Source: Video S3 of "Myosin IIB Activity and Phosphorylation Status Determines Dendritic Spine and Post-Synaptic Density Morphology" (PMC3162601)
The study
The authors use knockdown, inhibitors and mutants of myosin IIB, a motor protein that cross-links and contracts actin filaments, in cultured rat neurons. They ask what it does in dendritic spines, the small protrusions on dendrites that receive excitatory synapses, and in the post-synaptic density.

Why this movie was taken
It is the knockdown half of a pair, made to look at spine dynamics when myosin IIB is depleted over the long term; the control, with an empty vector, is Video S2. A live hippocampal neuron from an E19 rat embryo, 14 days in culture, co-expresses GFP and an shRNA vector against myosin IIB. GFP is the only signal, shown in grey; it shows the shape of the expressing cell and does not report myosin or actin. Single panel, time-lapse confocal, one image per minute, 20 frames, played at 3 frames per second. No clock or scale bar is visible in the frames supplied.

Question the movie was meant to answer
How do the protrusions of a myosin IIB knockdown neuron behave over minutes, and does this differ from control?

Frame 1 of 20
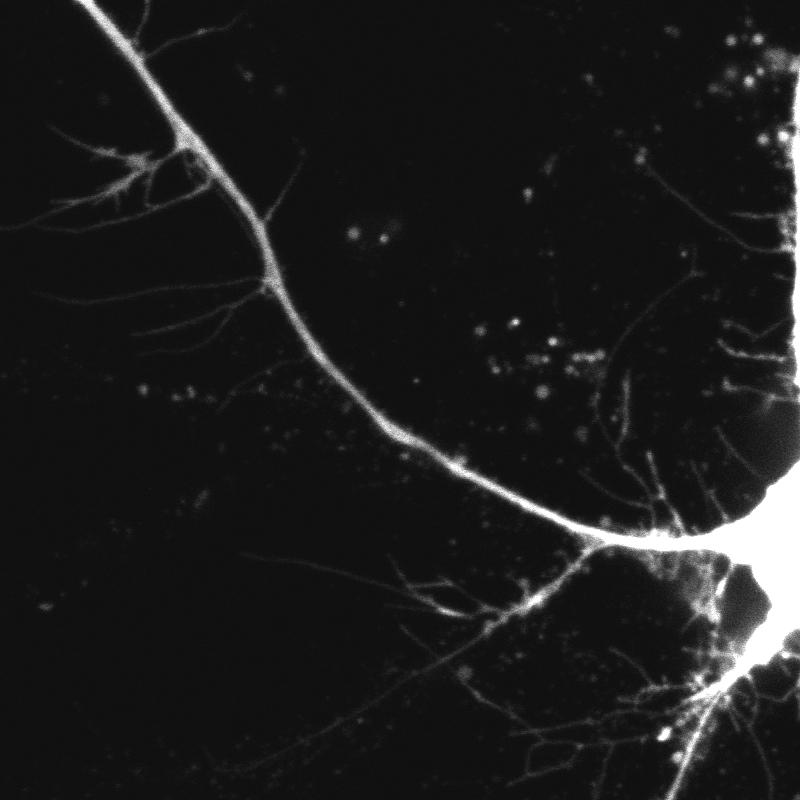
This hippocampal neuron is short of myosin IIB, and its dendrites carry long, thin, often branched protrusions rather than rows of compact, round-headed spines. GFP fills the cytoplasm, so it shows cell shape only; the soma and thickest processes are saturated, which could hide short spines there.

In other work, dendrites in young cultures send out actin-rich filopodia that sample passing axons, and by about two weeks many have been replaced by shorter spines with heads holding the post-synaptic density. Actin polymerisation pushes the membrane out, while myosin IIB assembles into bipolar filaments that cross-link and pull on actin, which probably helps to shorten the protrusion and shape its head. The movie asks what protrusions do over minutes when that contraction has been low for a long time.

Here, a smooth dendrite leaves the soma with clusters of fine processes along its shaft, some forking and far longer than a typical spine. A thin, ruffled sheet of cytoplasm spans the angle between two processes near the soma, resembling a lamellipodium, so actin-driven spreading is probably active there. Some of the longest threads could be thin neurites rather than filopodia. One frame cannot show motility, and attributing this form to the knockdown needs the control.

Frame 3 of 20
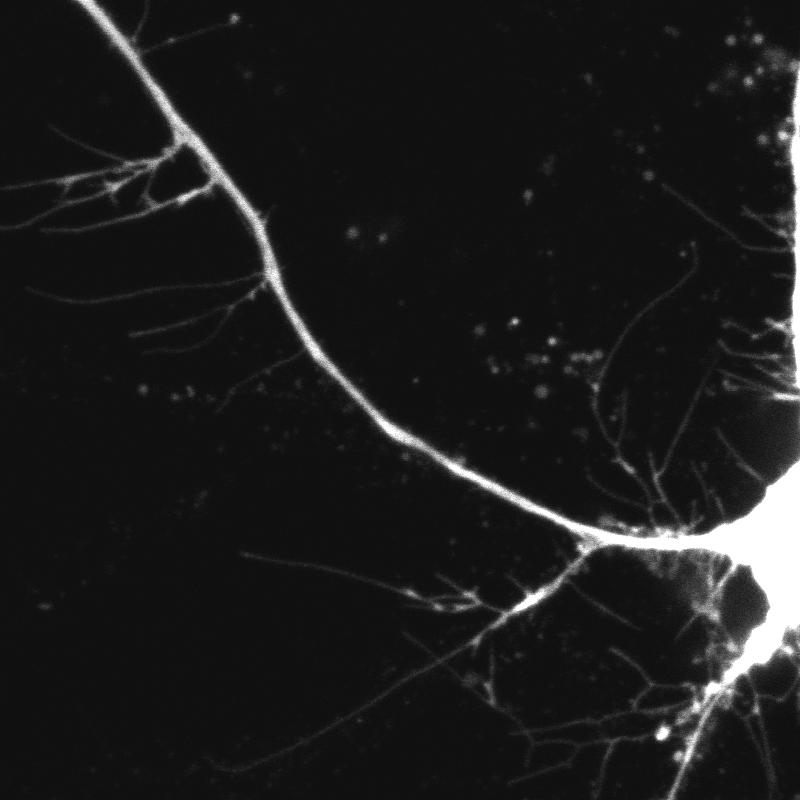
The protrusions are actively remodelling: within two minutes some grow several dendrite-widths while a neighbour withdraws. Above the dendrite near the soma, a short forked process sends out a straight branch that lengthens in both one-minute steps. On the side branch below, a stub at the first minute becomes a slender filopodium by the second, and in the distal cluster a branch extends outward. Such speed fits actin polymerising at the tips, which in other cultured neurons drives dendritic filopodia; their actin there is partly branched and of mixed polarity rather than tightly bundled (PMC9998662).

Farther along the dendrite, a single filopodium bends and shortens, then is reduced to a stub. Retraction therefore still occurs in this knockdown cell, perhaps through actin disassembly and retrograde flow, residual IIB or another myosin II.

Several of the longest threads keep their course, so motility is uneven and some may be adhered or be fine neurites. The sheet by the soma also rearranges its folds, supporting active ruffling. None of the new protrusions has acquired a spine-like head.

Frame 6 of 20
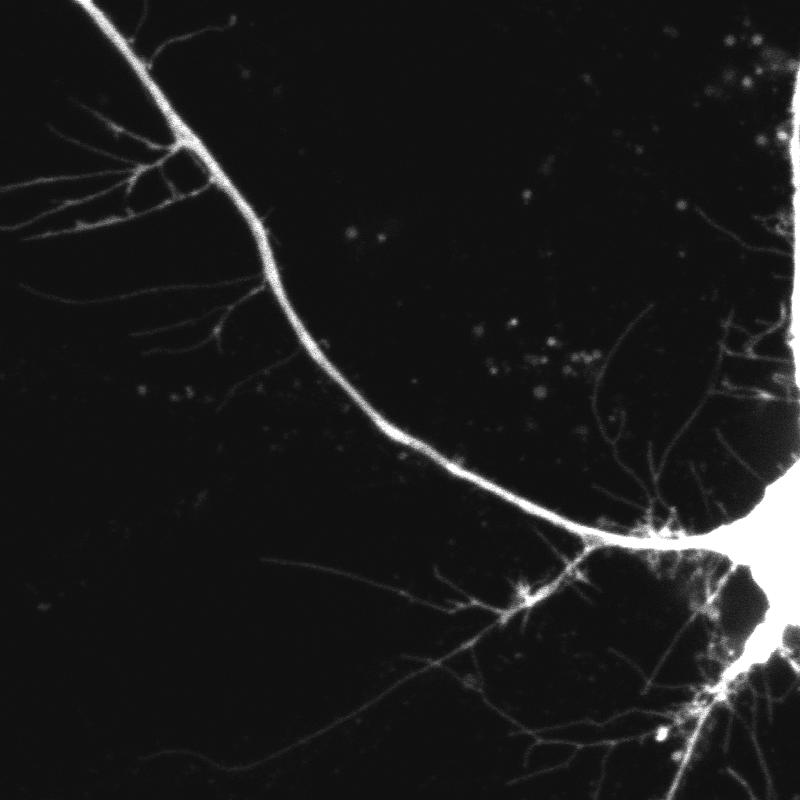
The neuron keeps remodelling by adding and withdrawing protrusions at the same time, with no net shift toward compact spines. On the side branch near the soma, a long filopodium is replaced by shorter ones, while a swelling farther out along the branch sprouts fine spikes and becomes a star-like tuft by the third minute. That suggests a local patch of new actin assembly, probably fed by cytoplasm pooled there.

A stub at the margin of the ruffled sheet becomes a long straight filopodium within about a minute, briefly carries a thickening, then persists. Another branch grows stepwise in the distal cluster.

The longest threads are also less static than I suggested: one extends from the side branch, while the curved thread above the dendrite shortens, mostly in the last minute. One distal protrusion holds its beaded tip in place as its base shifts along the dendrite, so the tip is probably adhered. Continued retraction shows that withdrawal does not require normal IIB levels, but GFP cannot identify the force.

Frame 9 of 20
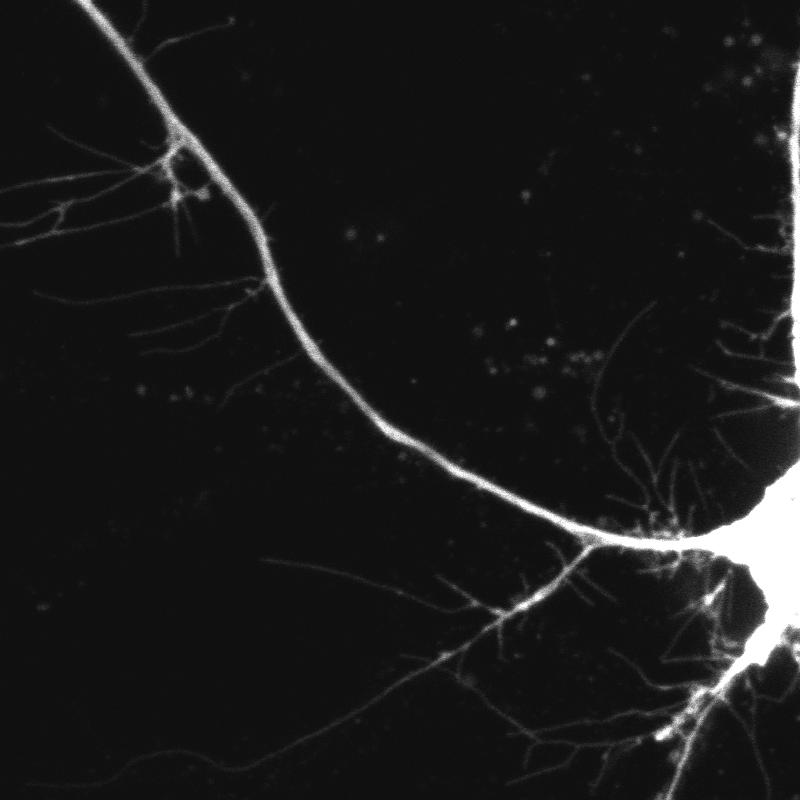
The neuron's sites of active outgrowth are short-lived and shift along its processes. The star-like tuft on the side branch disperses, leaving a smooth shaft and a slender spike, while a smaller ruffled swelling appears farther out before fading. This may be a travelling actin wave, as described in other hippocampal neurites, or separate patches switching on in turn. In the distal cluster, another spiky tuft forms, and a minute later it has dispersed while a spiny node with two long spikes swells on a neighbouring branch. The lowest long process now reaches the dendrite through this node and a bright knob beside the shaft, so material has gathered where a thin branch and that process met.

The fork above the dendrite loses about half of its long right arm in the last minute, while a filopodium beside it lengthens. The side branch's longest thread also extends, mostly in that minute. The ruffled sheet thins into threads, so spreading there has receded. Growth and collapse thus remain local and fast, and protrusions reorganise without visibly stabilising into headed spines.

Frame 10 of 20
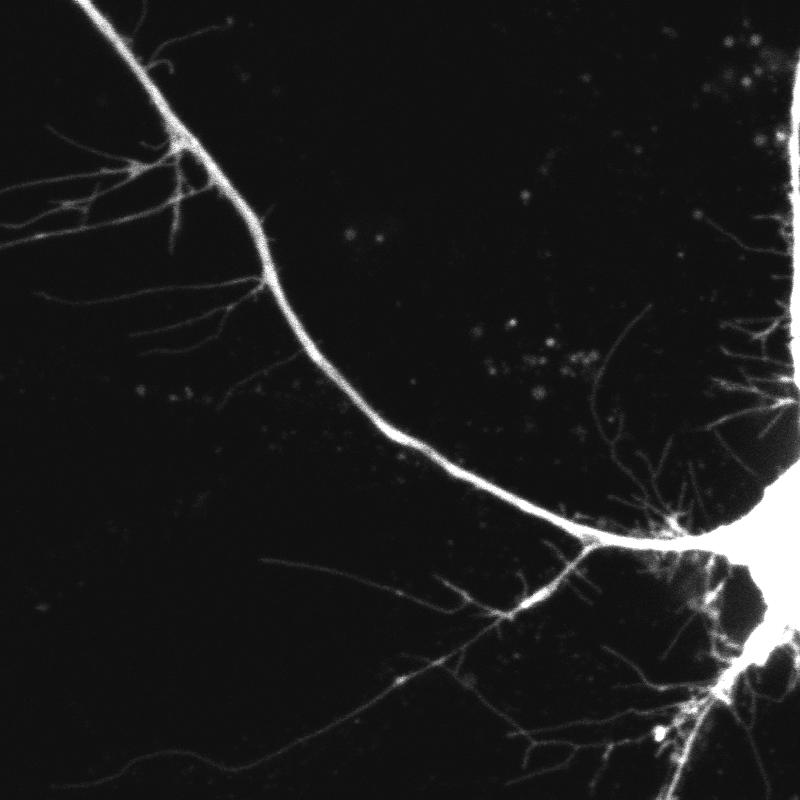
The neuron keeps shifting its outgrowth sites even within this single minute. The side branch's longest thread, which had just extended quickly, reverses and begins to shorten, so even a fast-growing tip can switch to withdrawal within a minute. In the angle near the soma, a straight filopodium disappears while another, whose tip met it, remains, so neighbouring protrusions are controlled separately. The faint sheet there partly spreads again. Across the dendrite, a triangular swelling gathers at the base of the fork as its arms shorten, probably a fresh actin patch drawing in cytoplasm.

On the side branch, one downward spike shortens, and a small swelling appears farther out than the previous one. This modestly favours an outward-travelling wave, although a moving packet of cytoplasm or an organelle would look similar.

In the distal cluster, the spiny node and its knob collapse, leaving the lowest process joined to the shaft by a thin root and one thicker spike. A new hooked protrusion appears farther along. A rounded bulb persists on the lower process, but GFP cannot show whether it is a synaptic spine head.

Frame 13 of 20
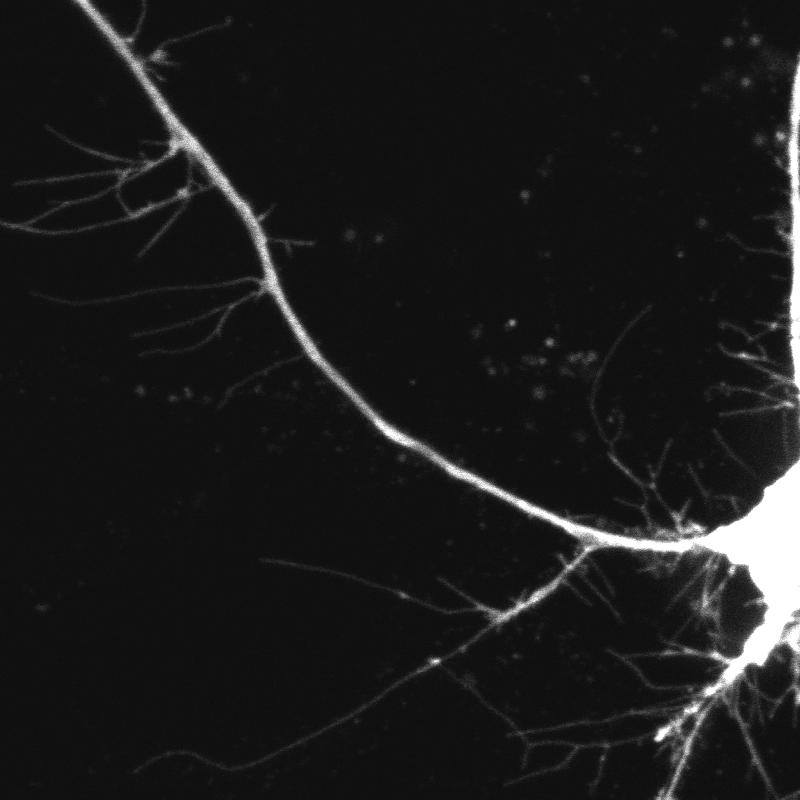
The neuron is withdrawing some of its longest extensions while sprouting new filopodia, so protrusion length here remains a changing balance of growth and loss. The side branch's longest thread goes on shortening back along its own path, mostly in the first minute and then more slowly, as if its tip had detached.

The bulb on the lower process stays in place and keeps roughly its size, only stretching toward the dendrite by the last minute. A fine process continues beyond it, so it may be a swelling along a process rather than the head of a spine. On the side branch, spikes appear and swelling spreads outward before shrinking, but the small outer swelling shifts back toward the soma. That weakens my outward-wave reading; transported cytoplasm or separate actin patches also fit.

A filopodium beneath the side branch lengthens, and others enter the angle near the soma from the lower process. Distally, the hooked protrusion becomes a spiky knob, and a filopodium elongates across the shaft in the last minute. Threads along the mid-dendrite barely change, so stability persists locally beside rapid turnover.

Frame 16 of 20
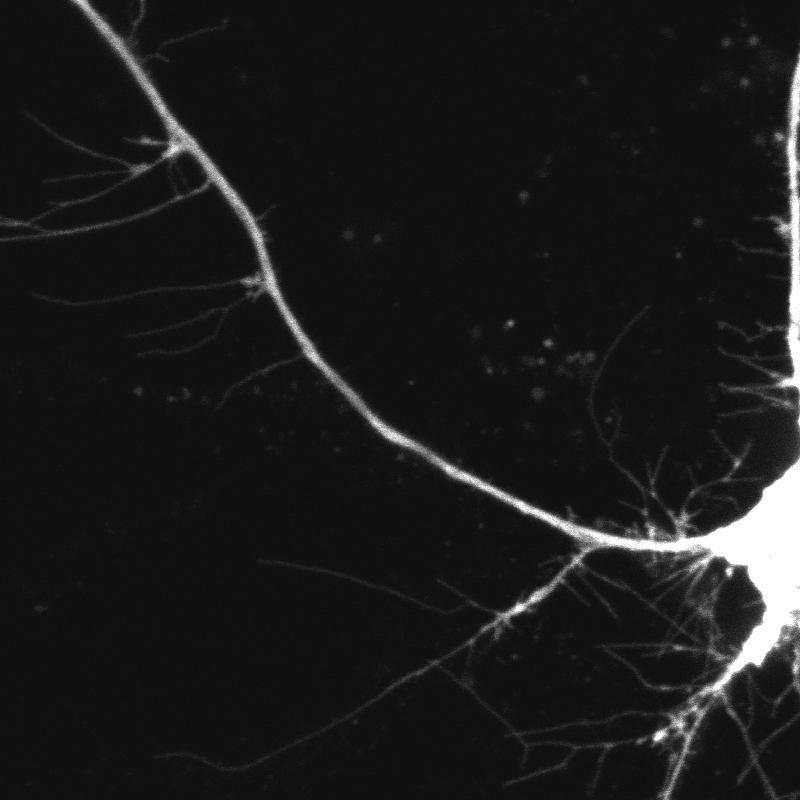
The neuron is building branched protrusions in bursts near the soma while losing recent outgrowths elsewhere. Above the dendrite, a process with a swollen base and forked tip appears in the first minute, then thins but persists. One tip arm lies where a faint, seemingly detached thread lay before, so cytoplasm may have filled an existing thin process, or new growth met it. In the angle below, a long straight filopodium spans most of the gap between the side branch and the lower process within the second minute, and remains.

The filopodium that had just grown across the distal shaft is reduced to a stub after one minute, and the neighbouring spiky knob collapses. A long spike hanging from the distal cluster kinks, then vanishes in the last minute. The side branch's longest thread shortens a little more and then halts in the last minute, and its small swelling disperses. A ragged swelling forms at the base of the mid-dendrite threads in the last minute, yet the threads largely keep their length, so activity at the base, perhaps actin assembly, can be uncoupled from tip growth. None of the new growth settles into a headed spine.

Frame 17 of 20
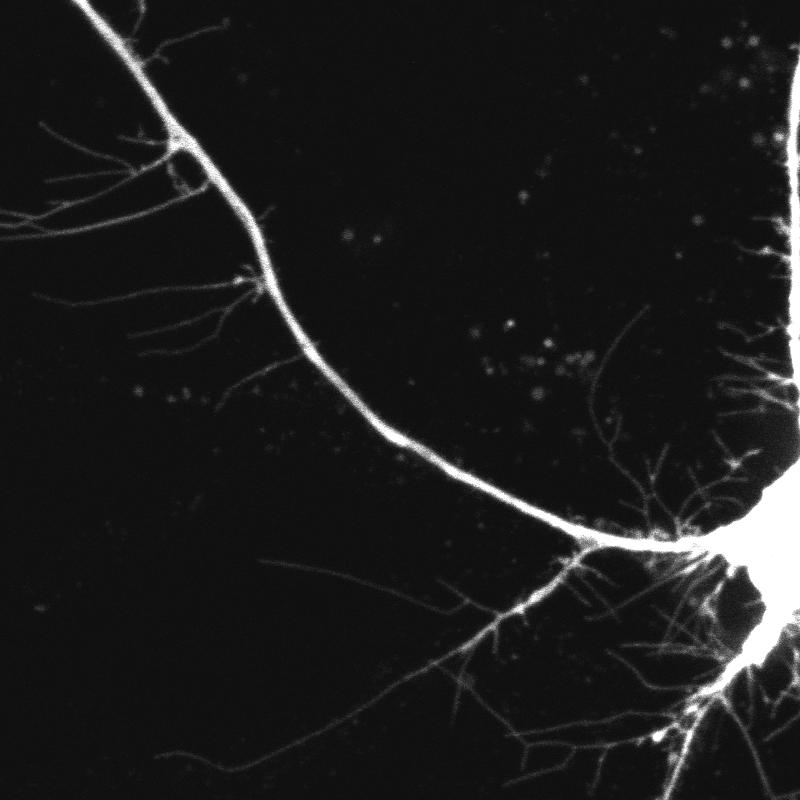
The neuron is rapidly redistributing its filopodia in the angle near the soma, losing one bridge as it builds new extensions. From the base of the main dendrite, a straight filopodium shoots toward the side branch within this minute, crossing one of that branch's filopodia, and its neighbours lengthen, probably through fast actin polymerisation at their tips. The filopodium that spanned the gap now has a break in its middle, with a segment left on each side. What I called a single filopodium was therefore probably two meeting tip to tip, although a thinned or defocused middle is possible.

Above the dendrite, the newly built process loses its swollen base while its fork thickens into a spiky node. Cytoplasm may have moved outward, or a new actin patch formed there. Farther out, the side branch extends a downward filopodium as its tufted swelling subsides. Its longest thread stays halted, and the mid-dendrite threads still hold their length, so turnover remains local.

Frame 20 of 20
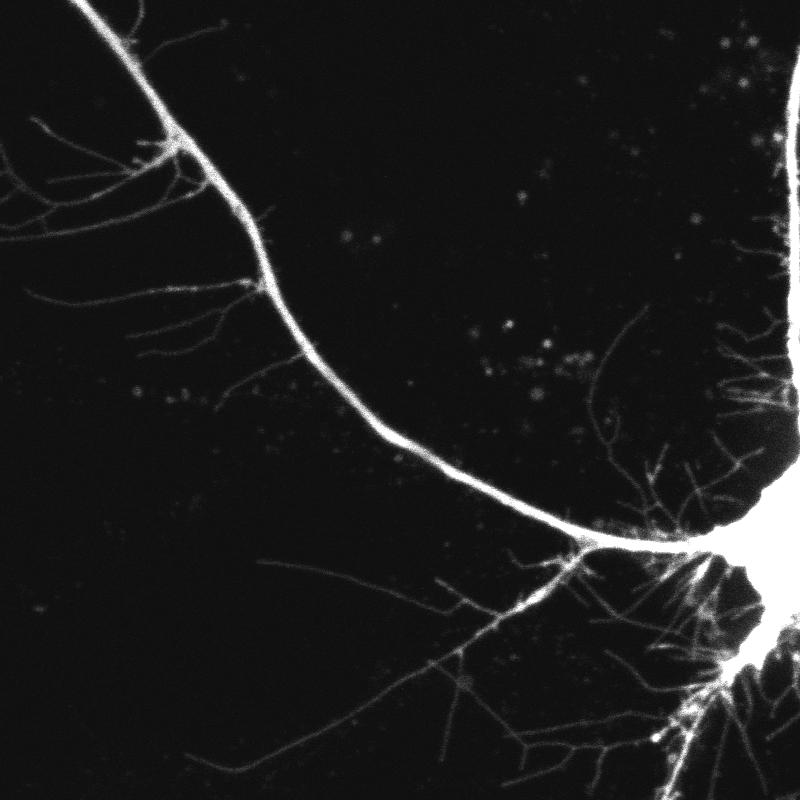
The neuron ends the movie still building and dismantling filopodia, and contacts between them form and break across the angle near the soma. The straight filopodium from the dendrite base and a short one from the side branch first join in a smooth curve, as if their tips had met and bent. A longer thread from the lower process then reaches the same crossing, completing a bridge with a straight side-branch filopodium that was already there. In the last minute the curve opens, leaving a stub on one side and a free tip on the other, while the straight bridge remains. The curved contact was therefore probably reversible, though one plane cannot prove touching.

Near the side branch's origin, a small swelling becomes a ragged spike and then a slender, bent filopodium, probably as a local actin patch feeds tip growth. The downward filopodium farther out lengthens in the first minute, then shortens slightly. Above the dendrite, the spiky node disperses within a minute while its fork persists. The longest thread shortens again, mainly in the first minute, so its halt was only a pause.

Across the movie, this knockdown cell keeps long, motile protrusions, and I see no new one mature into a headed spine; the bulb on the lower process stays in place. Whether the motility exceeds normal depends on the control.

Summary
Protrusion length reflects actin assembly at the tip balanced against disassembly and inward pull; myosin IIB normally adds cross-linking and contraction. GFP shows only the resulting shape. At 0 min this IIB-depleted neuron already carries long, thin, branched protrusions, and over 19 min it remodels them without a clear shift toward headed spines. Between 0 and 2 min, filopodia extend while a neighbour withdraws. By 5 min a spiky tuft has formed on the side branch, and it disperses by 8 min. The longest thread lengthens until 8 min, fastest in the last minute, then reverses and shortens to 19 min with one pause at about 14–16 min. A bulb on the lower process stays in place throughout, changing shape, with a fine process continuing beyond it. From 14 to 19 min, filopodia in the angle near the soma form a bridge, lose it and build another, while a forked process above the dendrite loses its swellings but persists. The mid-dendrite threads largely keep their length throughout, and the curved thread above the dendrite is still after 5 min, so rapid turnover sits beside local stability.

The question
The movie answers the first part. In this knockdown cell, many protrusions are long and motile, extending, retracting and branching within minutes (frames 1–3, 6, 9, 16–20). Others barely change (mid-dendrite threads, frames 1, 10 and 20), so motility is uneven. I saw no new protrusion mature into a headed spine, though saturation near the soma could hide short ones, and GFP cannot say whether the persistent bulb is synaptic.

The control, Video S2, looks clearly calmer. It too has long, thin and branched protrusions beside a ruffled dendrite, so length and branching alone do not set the knockdown apart in this pair, but most hold their place and shape for 19 min. Measured the same way in both movies, about 2% of traceable protrusion length vanished and 4% appeared per minute in the knockdown, against 0.1% and 0.4% in the control. This is one cell each; the control dims and shifts focus mid-movie, and its thick saturated dendrite hides its short spines. Higher turnover fits a role for IIB in restraining protrusions. In other neurons, blocking myosin II lengthens dendritic filopodia (PMC9998662). Attribution to the knockdown still needs more cells and rescue with shRNA-resistant IIB.

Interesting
1. Outgrowth sites recur. The distal cluster keeps the same dendritic root from frame 1 to 20 while its branches change. Local actin nucleators or adhesions may mark the root. Confidence is high for the persistence, low for the cause. Image F-actin with Arp2/3 or adhesion markers, then inhibit Arp2/3.

2. Swellings and spiky tufts flare and fade within minutes, sometimes without tip growth (mid-dendrite base, frame 16). They could be actin waves or moving cytoplasm. Confidence is moderate that they are local bursts, low for waves, since one swelling reversed direction. Co-image an actin reporter with a volume marker, at shorter intervals.

3. Protrusions that appear to belong to the same cell meet in the angle near the soma. One pair joins in a smooth curve (frames 18–19) that opens by frame 20, while a straight bridge remains. Self-avoidance may be weak or contacts briefly adhesive, although a single plane cannot prove touching. Confidence is low. Use z-stacks with a membrane label, and cut a bridge by laser to test for tension.

